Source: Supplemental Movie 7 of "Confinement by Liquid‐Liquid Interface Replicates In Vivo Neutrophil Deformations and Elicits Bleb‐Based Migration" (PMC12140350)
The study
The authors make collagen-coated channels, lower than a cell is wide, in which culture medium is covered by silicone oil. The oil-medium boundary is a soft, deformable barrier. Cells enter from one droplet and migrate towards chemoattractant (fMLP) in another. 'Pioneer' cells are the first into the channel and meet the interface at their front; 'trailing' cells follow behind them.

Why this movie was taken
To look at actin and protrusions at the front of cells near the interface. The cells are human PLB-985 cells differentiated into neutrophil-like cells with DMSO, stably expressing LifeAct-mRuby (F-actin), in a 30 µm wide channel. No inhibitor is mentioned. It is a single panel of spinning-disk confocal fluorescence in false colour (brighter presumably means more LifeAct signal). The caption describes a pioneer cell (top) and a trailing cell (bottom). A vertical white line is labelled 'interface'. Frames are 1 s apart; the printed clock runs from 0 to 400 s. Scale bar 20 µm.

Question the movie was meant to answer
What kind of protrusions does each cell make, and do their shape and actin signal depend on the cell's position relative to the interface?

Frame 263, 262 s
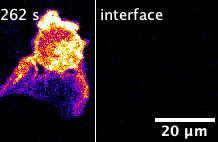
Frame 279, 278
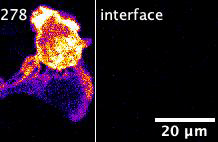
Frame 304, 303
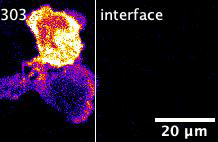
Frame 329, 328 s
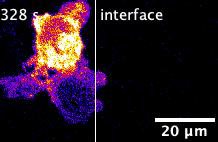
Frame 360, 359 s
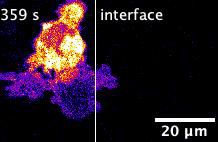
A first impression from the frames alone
Sheet-like, actin-edged front is replaced by blebs once the trailing cell reaches the line. Seen: a smooth front with a continuous LifeAct band advances at about 0.1 µm/s, stalls at the line for 10 s or more, and loses the band. From about 307 s, low-LifeAct rounded bulges jump 2-3 µm past the line. The same cell is its own before/after control, and the body signal changes little, so bleaching is unlikely. Established: mechanical load can shift cells from actin-driven protrusion to blebs. Inference: resistance of a soft liquid boundary is enough to trigger the switch in a neutrophil-like cell.

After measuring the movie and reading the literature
Neutrophil-like cell switches to blebs at oil boundary
In one filmed cell, a smooth actin-edged front stalls at a marked oil boundary and is replaced over about a minute by fast, rounded, actin-poor bulges, which is what the source paper itself reports this movie to show.

What is not shown comes first. This is one trailing cell (1 of 1 that reaches the line), and none of the three other movies opened shows a cell arriving at the boundary. The oil boundary is a drawn line, and there is no membrane or myosin marker and no change of interfacial tension. The cause is therefore inferred.

The event itself is real. A PLB-985 cell advances beside a pioneer with a smooth front carrying a LifeAct band, at 0.065-0.114 µm/s. At the line the middle of the front almost stops, at 0.004 µm/s over frames 288-306, while the upper and lower parts only slow, to 0.037 and 0.046 µm/s. The edge-to-body ratio falls from 5.4 at frame 296 to 1.7 at frame 320 and 1.3 at frame 360. Body and summed signals stay level, so bleaching or focus loss is a poor explanation.

Four fast outward steps follow, at about frames 307, 317, 346 and 361, with none from frame 244 to 305. Earlier hits of the same detector, at frames 155-243, look like the curved front entering new rows and pioneer filopods rather than blebs. The three bulges measured peak at 0.7-1.2 µm/s and extend 2-3 µm. The first is dim and later refills, as a bleb does.

Two details of the first reading, and of my first draft, need correcting. The wait at the line is not one delay: about 17-33 s in the upper front, 9-20 s in the lower and 77-88 s in the middle, depending on threshold. The order of band loss and bleb also differs. The band halves about 50 s before the bleb in the middle, together with it below, and mostly after it above. Band loss is therefore not shown to be the step that permits blebs.

Resistance at the boundary remains the likeliest cause in this cell. The pioneer bulges at the same time, short of the line, so a shared squeeze or an uneven boundary remains possible. Contact with the pioneer alone is less likely, because the cells visibly abut about 155 s before the first bleb.

The finding is not new. The paper states it in Section 2.6 and the conclusion, shows stills of this event in Fig 6G, and titles the movie 'Transition to blebbing'. Figs 3, 4 and 5 were opened; the S11 panels could not be displayed. The nearest independent paper opened, PMC7007555, shows load switching Dictyostelium to blebs within 10 s through Piezo. Only the staggered waits in one cell are left, and uneven contact could explain them.

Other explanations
1. Squeeze or contact with the pioneer: about 12%. For: the pioneer's upper-right region grows from 30 to 71 µm² at frames 296-336, overlapping the switch. Against: the two cells visibly abut from about frames 140-150, some 155 s before the first bleb, with the sheet intact.
2. Spontaneous turnover or bleb timing: about 8%. For: n=1, variable waits, and a broad faint protrusion in S5. Against: no fast step from frame 244 to 305, then four near the line.
3. Bleaching, focus or display artefact: under 3%. Body and summed signal stay level while the edge/body ratio falls about four-fold.
4. A fast actin sheet slipping under the oil: under 5%. Bulges are rounded and LifeAct-poor at first.

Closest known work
PMC12140350 (source; text passages and Figs 3-6 opened): same event, same interpretation; lacks a plotted time course.
PMC7007555 (passages opened) is the nearest independent result: load raises Dictyostelium blebbing from about 2 to 10 per cell per minute within 10 s, through Piezo. Same switch; differs in organism and in uniaxial load under agarose rather than a liquid boundary ahead.
PMC5051935 and PMC5532237 (search abstracts only, not opened): Dictyostelium blebs in resistive or confined environments.
Left as new: only the unplotted wait times in one cell.

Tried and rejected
Band loss before or with each bleb: rejected; of three sites compared, one before, one together, one mostly after.
A single 20-27 s delay: rejected; it varies with height and threshold.
The first automated half-loss test in a check returned almost no values because missing values spread through the smoothing; it was replaced by a check.
Repeated frames: none. Bleaching in this movie: not enough, though S5 fades from 72 to 44.
Pioneer as counter-example: its protrusion past the line at frames 84-128 starts dim and later fills, so it looks bleb-like. Its later bulge stays 1-4 µm short of the drawn line, so the line may not mark the true boundary or blebs need not form only there.

